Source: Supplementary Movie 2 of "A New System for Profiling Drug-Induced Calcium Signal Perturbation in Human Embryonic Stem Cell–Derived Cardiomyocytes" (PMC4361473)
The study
The authors culture Cytiva cells, a mixed population of cardiomyocytes (about half) and other cells derived from the H7 human embryonic stem cell line, and develop an image-analysis system to measure the amplitude and timing of calcium signals within and between cells, with and without drugs.

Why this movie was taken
It is part of the basic description of the cultures at different ages, alongside movies of days 3 and 7 after seeding. This one is day 4 (batch 7396634); no drug is mentioned. Left: the calcium dye fluo-4 (green, brighter when calcium rises), by confocal microscopy with a 63x oil objective at 37 °C. Right: a greyscale view of apparently the same field, probably transmitted light (not stated). Images were recorded every 100 ms; the printed clock runs from 14.07.47 to 14.08.17, about 30 s. Recorded regions were 0.021 mm2; there is no scale bar.

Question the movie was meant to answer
At this culture age, what do the calcium signal and the cells do over the recording, in which cells, and how does the timing compare between cells?

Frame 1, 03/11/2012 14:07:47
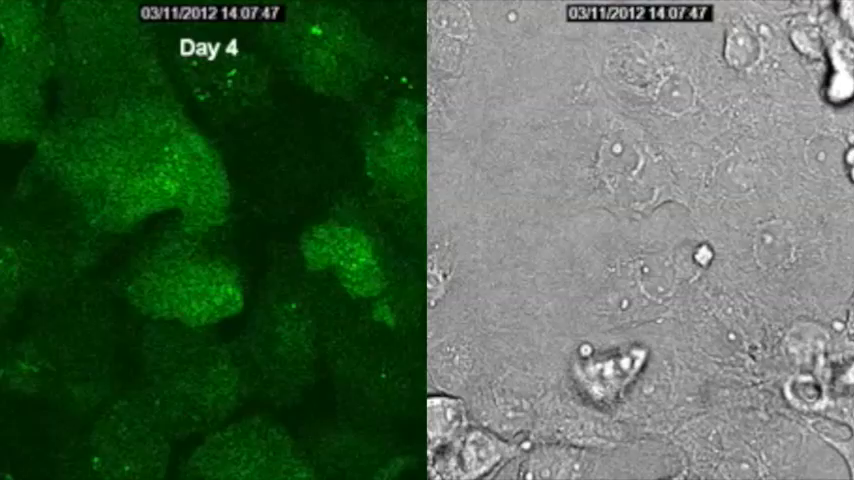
This culture is a thin sheet of human stem cell-derived cardiomyocytes mixed with other cell types, four days after seeding. In a cardiomyocyte, an action potential opens L-type calcium channels, and the entering calcium triggers further release from the sarcoplasmic reticulum through ryanodine receptors. The rise activates the myofilaments, then SERCA and the sodium-calcium exchanger clear the calcium and the cell relaxes. From other work, immature cardiomyocytes like these often fire spontaneously, rely more on calcium entry, and pass excitation through gap junctions. Fluo-4 will show which cells produce such transients here and whether they fire together, while the greyscale view may reveal contraction.

At the start, the cells differ strongly in fluo-4 signal: a broad, spread cell or group of cells, an oval cell beside it and a small angular cell are bright, while many neighbours stay dim. The greyscale view shows mostly flat, spread cells with visible nuclei and a few rounded, refractile clumps, perhaps dying cells. Fluo-4 brightness also depends on dye loading and cell thickness, so one frame cannot separate resting cells from cells in mid-transient, nor identify the cardiomyocytes. The bright puncta are probably dye trapped in vesicles or other organelles rather than local calcium release; dye trapped this way should stay bright between beats.

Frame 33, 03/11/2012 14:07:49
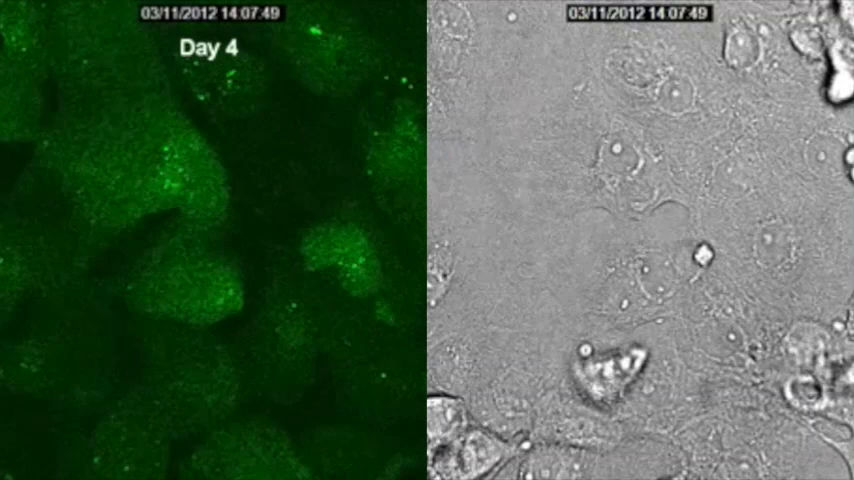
The sheet fires one shared calcium transient. Most cells brighten together at 14:07:48, then fall back over roughly a second, a fast rise and slower clearance that fits an action potential triggering entry and release, followed by SERCA and sodium-calcium exchanger removal. No wavefront is resolved, so excitation probably spreads quickly through gap junctions.

The cells differ more in shape of transient than in onset. The polygonal cell beside the small angular cell, almost invisible at rest, reaches its plateau early and is nearly dark again while the broad and oval cells, which climb more slowly, remain bright. Calcium handling probably varies between cells, though dye loading or buffering could contribute. A neighbouring dark region gains little raw signal, but its rise relative to its own dim resting level is about as large as the broad cell's, so sparse dye is likelier than a feeble response.

The puncta outlast the transient, supporting trapped dye. The diffuse signal is now lower than at the start, so the first frame probably caught the tail of an earlier beat. In the greyscale view, nuclei and clumps over most of the textured area shift after calcium rises, furthest about 0.4 s later, and then return. Different structures move in different directions, so this is contraction rather than stage drift.

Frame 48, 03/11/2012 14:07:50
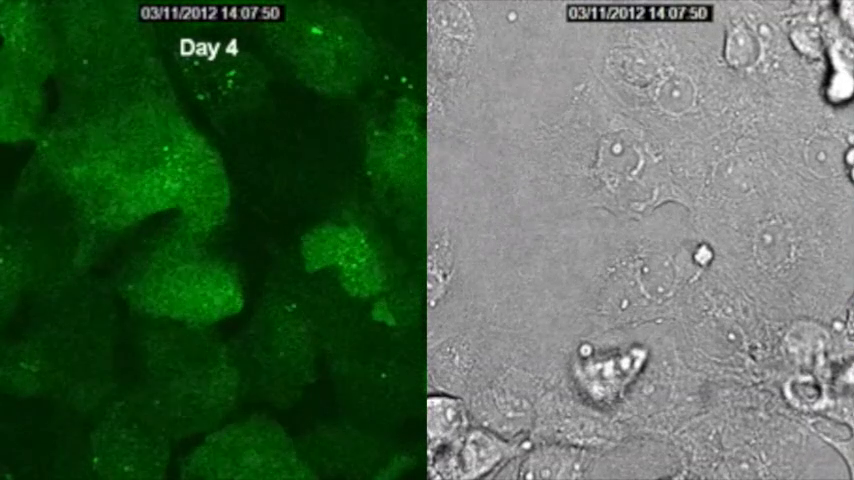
The coupled sheet fires again, about 1.7 s after the previous transient, so it beats repeatedly rather than having fired once. The lowest strip of cells lights up first and the rest of the field follows in the next 0.1 s image. The boundary runs straight across several unrelated cells, so a line-by-line scan catching the onset near its end explains it better than excitation entering from that side. From other work, stem cell-derived sheets conduct at tens of millimetres per second (PMC5339708), which would cross this field in a few milliseconds, too fast to see here.

Each cell largely repeats its own transient. The side-edge cell is already fading while the broad and oval cells are still rising; the polygonal cell stays near its plateau until they peak, then drops faster than they do, and those two remain above rest now. This repeat makes a stable cell property likelier than chance: the slower cells probably have a longer action potential, weaker SERCA or exchanger clearance, or more calcium buffering. The dark region again rises and falls early.

In the greyscale view, nuclei and clumps again shift after the upstroke and return, so each beat so far is followed by contraction.

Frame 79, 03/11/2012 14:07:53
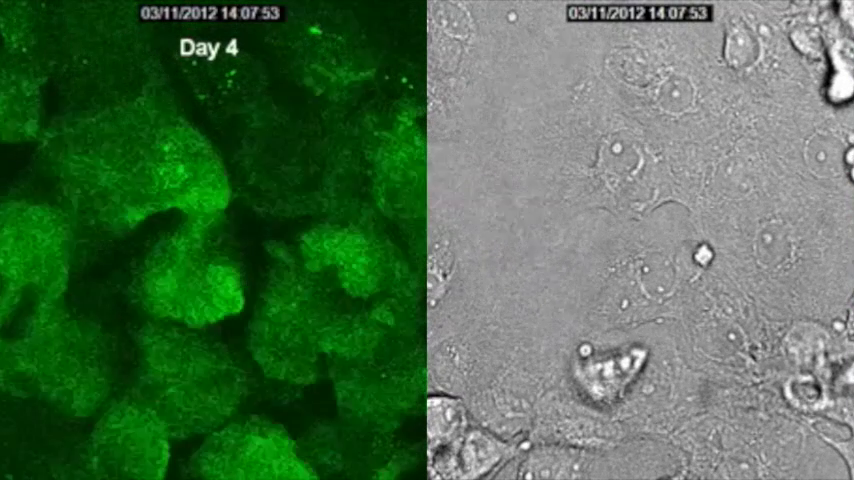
The sheet completes another shared beat, which began about 1.4 s after the last, and starts the next about 1.5 s later. Calcium falls back nearly to rest across the sheet between beats, leaving mainly the broad, oval and small angular cells visible.

This frame catches the upstroke. Calcium is already high in the polygonal cell, the side-edge cell across the culture from it and the lower cells, while the uppermost cells have barely begun; line-by-line scanning accounts for that top-to-bottom difference. Scanning does not explain unevenness across a single level: the side-edge cell is almost at its peak while the oval cell beside it is still patchy, bright at its outer end and dimmer inside. The broad and oval cells become even only near the peak of the beat just finished. From other work, embryonic stem cell-derived cardiomyocytes lack T-tubules, so calcium rises near the surface before the interior (PMC4055054); thickness and a delayed nuclear rise could add to the pattern.

The side-edge cell clears calcium first and the polygonal cell next, well before the broad and oval cells. During the completed beat the greyscale structures shift, furthest about 0.4 s after the upstroke, then settle, again showing contraction.

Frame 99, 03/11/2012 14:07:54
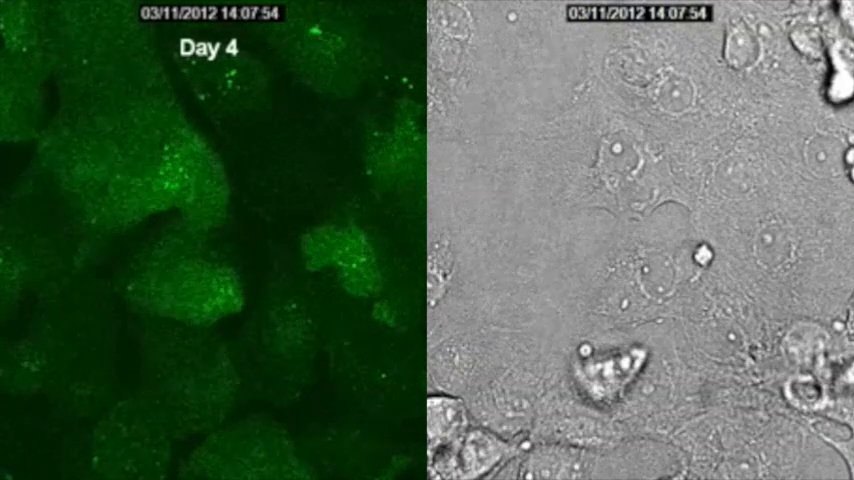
The sheet completes another beat, and calcium falls almost to rest. The side-edge cell is well into recovery while the broad and oval cells are still at their peak; the polygonal cell is still on its plateau then, but halves its signal about 0.5 s after the upstroke, ahead of the oval and broad cells. This same order over several beats supports lasting differences in action potential length or calcium clearance.

In the broad and oval cells, the patchy signal of the upstroke fills in and evens out within a few tenths of a second, as expected if calcium spreads or is released inward from where it first rose. They then dim gradually, consistent with SERCA and sodium-calcium exchanger removal, and remain the brightest cells with the small angular one. Their puncta persist as the diffuse signal falls, again favouring dye trapped in organelles.

In the greyscale view, the culture contracts. Nuclei near the oval cell, the lower-edge clump and the clumps at the far side all shift after calcium rises, furthest at about 0.4 s, and recover as calcium falls. The far-side clumps move inward while the nucleus and clump move toward the lower edge, so the tissue between them is drawn together. The smooth area near the side-edge cell lacks contours that could reveal movement.

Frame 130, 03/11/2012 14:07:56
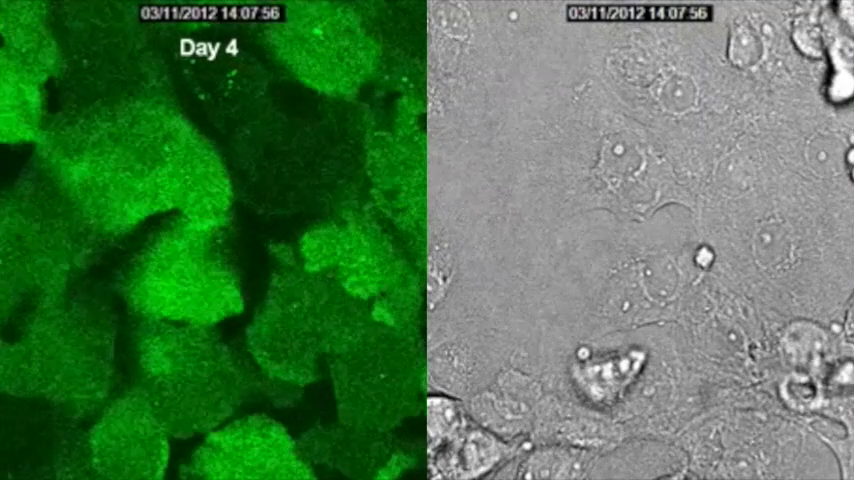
The sheet runs through another full calcium cycle and is now near the peak of the next beat, about 1.7 s later, a longer pause than the 1.4 to 1.5 s before the last beats, so the rhythm is steady but not strict. Calcium rises within about 0.3 s, takes about a second to clear, then stays low for roughly half a second, leaving time for SERCA and the exchanger to bring it nearly back to rest before the next action potential.

The order holds: the side-edge cell passes its peak while the broad cell is still filling in, and the polygonal and lower cells reach their plateau ahead of it.

The dark region beside the broad cell brightens at once in each upstroke, is still most of the way up when its neighbours peak, and is nearly dark 0.2 to 0.3 s later. Its time course matches the fast side-edge cell rather than its slow neighbours, so it is probably an excited, fast cell with little dye, not a silent one lit by neighbouring glow.

In the greyscale view, contours across the textured area, including those above the lower-edge clump, shift after calcium rises and settle between beats, as contraction should.

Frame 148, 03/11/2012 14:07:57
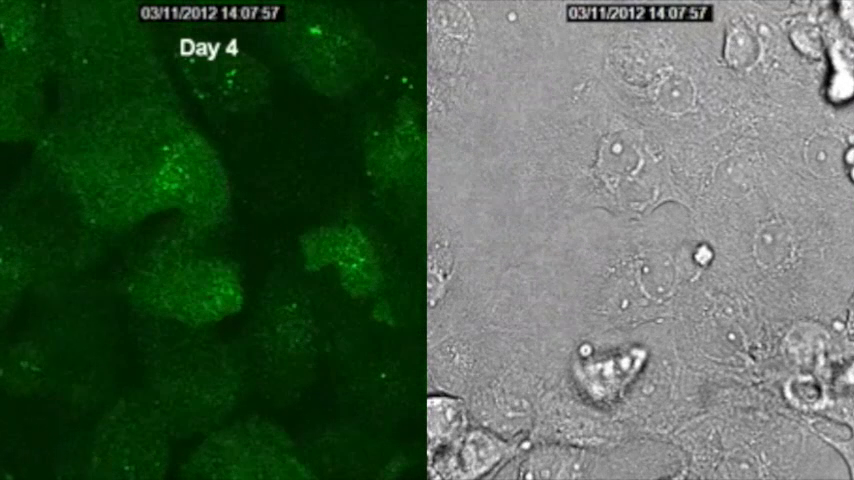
The sheet spends this interval in recovery: calcium is cleared from every responding cell and no new beat begins. The diffuse fluo-4 signal drops steeply in the first few tenths of a second, then declines more slowly. This would fit SERCA and the sodium-calcium exchanger removing less calcium per unit time as cytosolic calcium falls, with slow release from buffers perhaps extending the tail.

The polygonal cell is nearly dark while the broad, oval and small angular cells still hold clear signal, repeating the earlier order. Resting dye brightness contributes to that remaining signal, so it cannot all be read as high calcium.

As the cytosol dims, puncta stand out near the nuclei of the broad and oval cells, probably dye held in perinuclear organelles.

In the greyscale view, the whole textured part of the culture relaxes. Nuclei, the lower-edge clump and the far-side clumps are at their furthest displacement early in this interval, then return in different directions, and most of the movement is over about 0.8 s after the upstroke while the broad cell still holds calcium signal. That is relaxation, not whole-field drift.

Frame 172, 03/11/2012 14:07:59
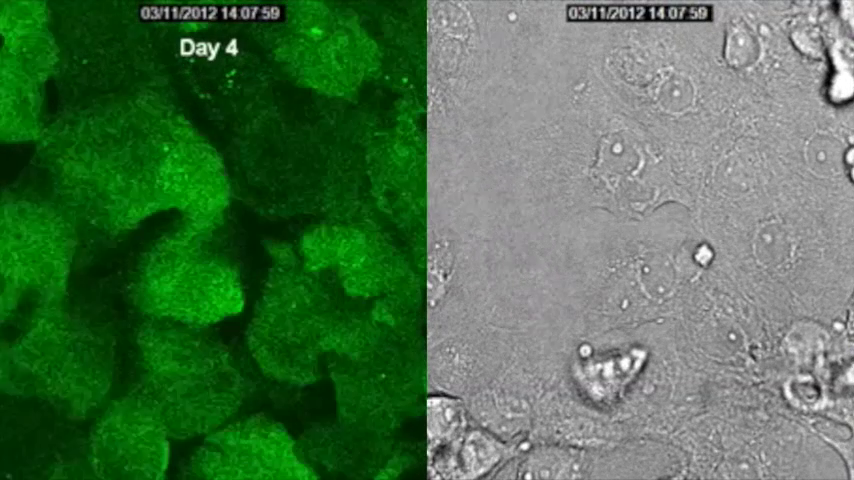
The sheet completes another shared beat and is already in the upstroke of the next, roughly one and a half seconds after the last. The previous cycle was slightly longer, so pacemaking is rhythmic but not strictly regular. The quiet phase shortens a little, and the broad cell still holds slightly more signal just before this upstroke than before the previous one, as expected if SERCA and the exchanger had less time to clear calcium.

The side-edge cell is brightest at once and is fading by about 0.3 s, just as the broad and oval cells reach their even, brightest state. The polygonal cell is early to its plateau but holds it until then, and falls afterwards. Shared onset with unequal duration again points to coupled excitation but cell-specific calcium handling.

The dark region beside the broad cell brightens faintly at both upstrokes, has begun to fade by the intervening peak and is dark shortly after it, strengthening the case for a brief transient there.

In the greyscale view, contours across the textured area shift after calcium has risen, furthest at about 0.4 s, then settle, which fits calcium-triggered contraction.

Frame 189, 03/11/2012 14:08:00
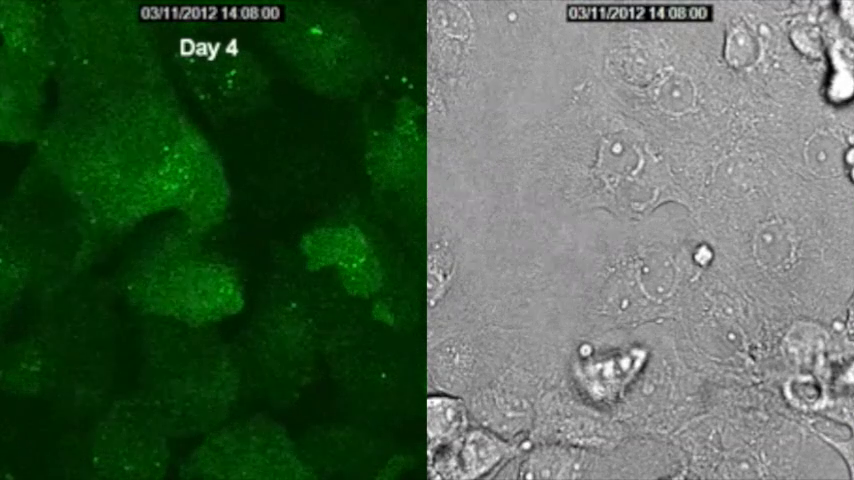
The sheet finishes this beat with a full-sized transient, then spends most of the interval clearing calcium, and no further beat has begun. The broad and oval cells reach their usual brightness, suggesting their calcium stores and channels had recovered enough after the preceding pause.

The side-edge cell is already fading when the oval cell peaks, and the broad, oval and small angular cells again hold signal longest. The dark region beside the broad cell is lit from the upstroke to the peak and dark well before these slow cells have recovered, so its brief transient repeats.

In the cell below the oval one, a bright compact spot stands out at the peak and disappears within a few tenths of a second. It rises and falls almost in step with its surroundings, so it is probably a thicker or better-loaded part of the cell. A different oval patch in that cell, and one in the cell at the lower side edge, behave otherwise: they lag the surrounding cytoplasm in the upstroke and fade later. These are probably nuclei, where in other work calcium rises with a delay and decays slowly (PMC6373492).

Greyscale contours move with this beat and are back in place by its end, again showing contraction and relaxation.

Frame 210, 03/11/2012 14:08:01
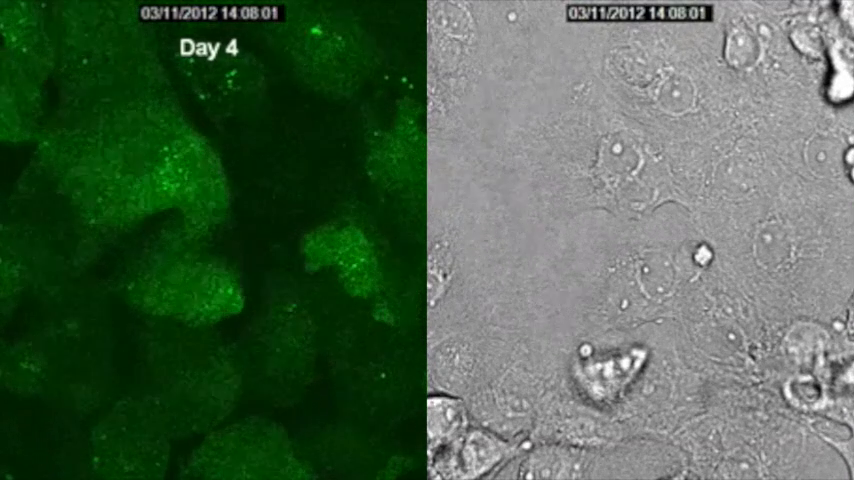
The sheet fires and clears one more shared transient, starting about 1.4 s after the last. The transient is full-sized, and although calcium starts from slightly above its lowest resting level, SERCA and the exchanger clear it again without progressive build-up.

In the oval cell, calcium is high first at the outer end and lower farther in, then fills as the cell becomes even at its peak, again fitting inward spread or delayed release. The side-edge cell has largely faded, and the cells below have dimmed, while the oval and broad cells stay bright.

The compact spot below the oval cell repeats: faint early in the upstroke, bright at the peak, gone during recovery. Its cell rises and falls with nearly the same timing, so the spot looks late mainly because it becomes the brightest part, which fits locally thick cytoplasm better than a slow nucleus. It appears to overlie the small round body on the clump, so that body's own signal is a rival explanation.

In the greyscale view, contours across the textured area shift most just after the peak, then settle, consistent with contraction lagging calcium.

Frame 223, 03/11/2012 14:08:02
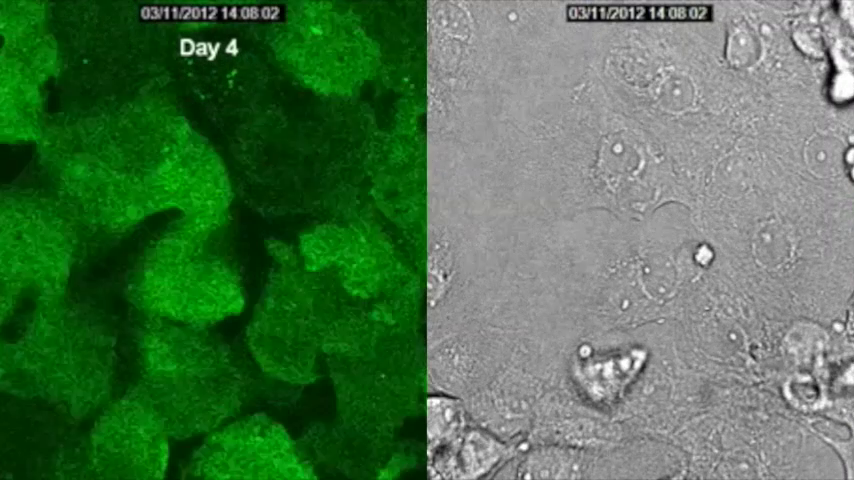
The sheet finishes recovery, rests, then fires another shared beat about 1.9 s after the last, a clearly longer pause than the 1.4 s before it. The diffuse fluo-4 signal eases down in the broad and oval cells and levels off at its lowest so far, so the extra time let SERCA and the sodium-calcium exchanger bring calcium closer to its resting balance. That baseline, with no creeping rise, gives no sign of early calcium leak triggering the beat, although the pacemaking cells may lie outside the field.

Most cells then light up within roughly 0.1 to 0.2 s, including the side-edge, lower and polygonal cells, supporting rapid electrical coupling. The oval cell is already fairly even, while the upper part of the broad cell lags behind its bright lower margin. A dark oval patch inside the side-edge cell stays unlit, perhaps a nucleus not yet reached by calcium or a gap between cells.

The dark region beside the broad cell again brightens during the upstroke. Greyscale contours have barely begun to move, which is compatible with contraction lagging calcium.

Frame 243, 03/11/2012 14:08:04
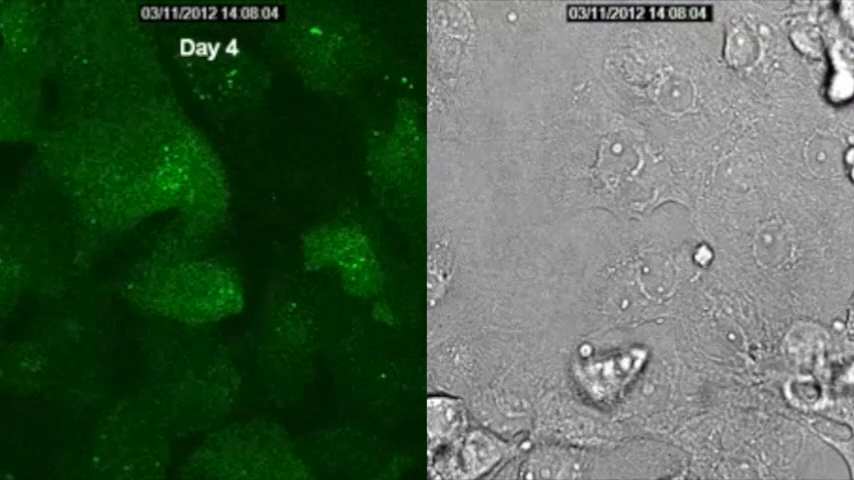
The sheet completes this beat and returns to rest, with no new one starting. Calcium peaks first in the side-edge cell, which is well down when the broad and oval cells are still strongly lit; the polygonal cell holds a plateau until they peak and then falls faster. The broad and oval cells dim over roughly a second and change little at the end, again fitting slower clearance, a longer action potential or more buffering.

At the peak, the signal runs continuously through the narrow neck between the broad and oval cells. The neck then fades sooner than either body. It is probably thin cytoplasm, with more membrane per volume for moving calcium, and the two may be one cell or closely joined neighbours.

The compact spot below the oval cell was already bright during this upstroke and dims with its surroundings, so it does not behave like a nucleus that fills and empties late. The dark oval patch in the side-edge cell never clearly fills, making a late nucleus less likely than a gap.

In the greyscale view, nuclei and clumps shift by roughly 1 µm, if the field is the stated recorded area, and return before calcium is fully cleared. In other stem cell-derived cardiomyocytes, contraction also starts after the calcium rise and falls slightly earlier (PMC5754453).

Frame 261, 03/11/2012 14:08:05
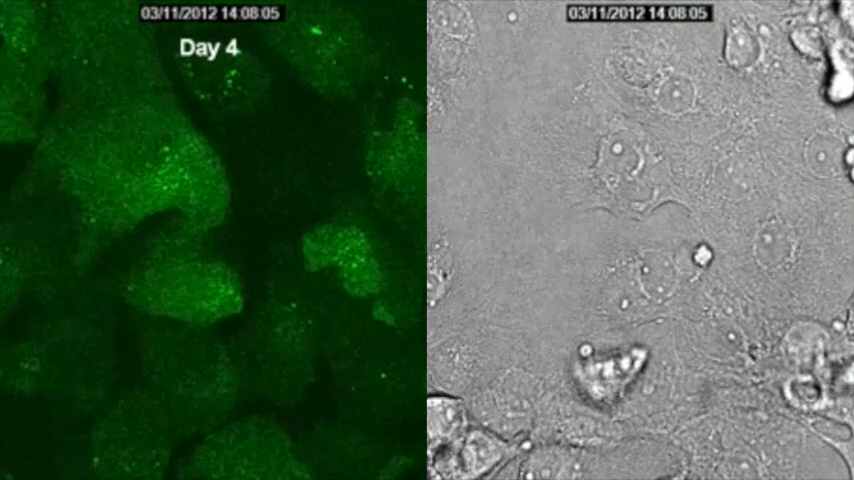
The sheet fires another shared beat from near rest and has almost cleared it by the end, with the broad and oval cells still slightly above their level before the upstroke. Most cells rise together within about 0.2 s, so coupled excitation continues.

Recovery again separates the cells. The side-edge cell is already dimming as the oval cell peaks, and the polygonal cell drops sharply just afterwards. As the side-edge cell darkens, a tapered extension of the broad cell stays lit beside it. It dims a little sooner than the broad cell's body but clearly later than the side-edge cell, so decay rate changes sharply at the boundary. That favours each cell's own action potential or calcium clearance over a gradient across the culture.

Below the oval cell, a broad patch brightens with the upstroke, looks like a compact spot as dimmer surroundings sink into the background, and disappears. Its relative time course matches the surrounding cytoplasm, so thicker cytoplasm explains it better than late entry or slow clearance.

In the greyscale view, contours over the textured area shift around and just after the peak, then settle, consistent with contraction.

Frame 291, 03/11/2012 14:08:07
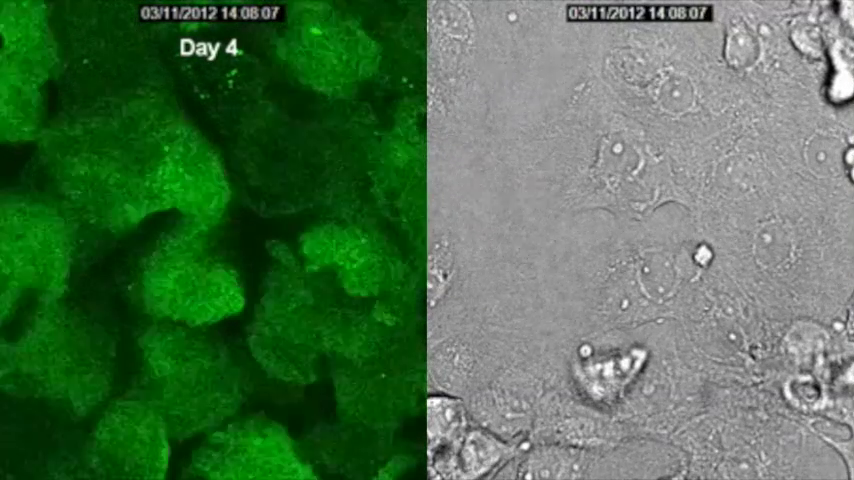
The coupled sheet completes another shared transient and is in the upstroke of the next about one and a half seconds later, close to its usual spacing. Calcium falls back to a low resting level before this upstroke, giving no sign that SERCA or the sodium-calcium exchanger is overloaded.

The side-edge cell is fading when the broad and oval cells become even and brightest, and it and then the polygonal cell are nearly dark while those two still hold signal. In the current upstroke the broad cell is again brightest along its lower end while its upper part lags, repeating the uneven filling.

Below the oval cell, the compact spot is faint early in the completed beat, stands out at the peak and dims with its surroundings; it is faint again in this upstroke. By contrast, an oval patch in the cell at the lower side edge is darker than its cytoplasm in both upstrokes and stays lit after it in the completed beat, as expected for a nucleus that calcium enters and leaves late. The dark patch in the side-edge cell stays unlit, still favouring a gap.

The greyscale contours shift and return with the completed beat, so contraction follows it too.

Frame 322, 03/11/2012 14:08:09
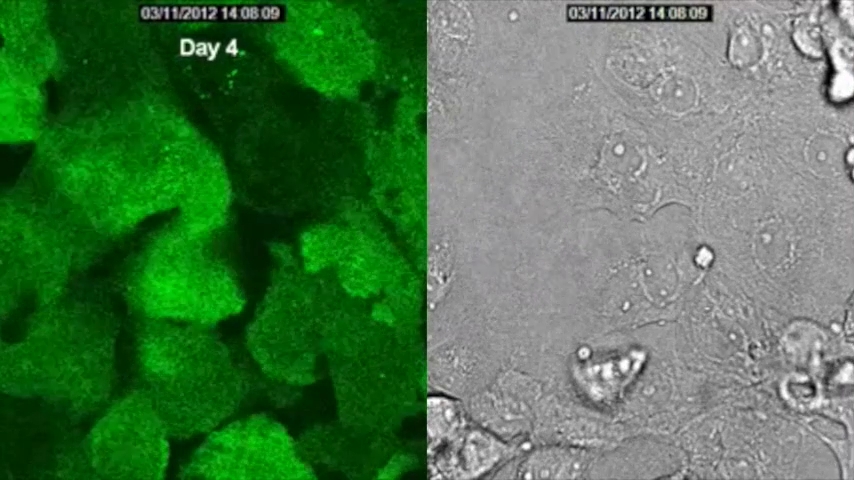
The sheet clears the previous beat and fires again only about 1.9 s after it, one of its longer pauses. Diffuse fluo-4 signal in the broad and oval cells falls steeply at first, then eases down almost until the next upstroke and ends unusually low. The longer pause probably gave SERCA and the sodium-calcium exchanger more time to clear calcium, so resting level follows the beat spacing rather than building up.

The side-edge cell again dims while the broad and oval cells are still rising toward their brightest, even state. The cell at the upper corner beside the broad cell also brightens late and stays lit after the side-edge cell has faded, so slow handling extends beyond that pair. The compact spot below the oval cell brightens during the rise with the cell around it.

In the greyscale view, an outline beside the lower-edge clump sharpens just after each upstroke and fades during rest, while nuclei and the clump itself shift and return. The nuclei and clump move toward the lower edge and the far-side clumps move inward, which fits contraction pulling neighbouring cells together, perhaps also changing local cell thickness.

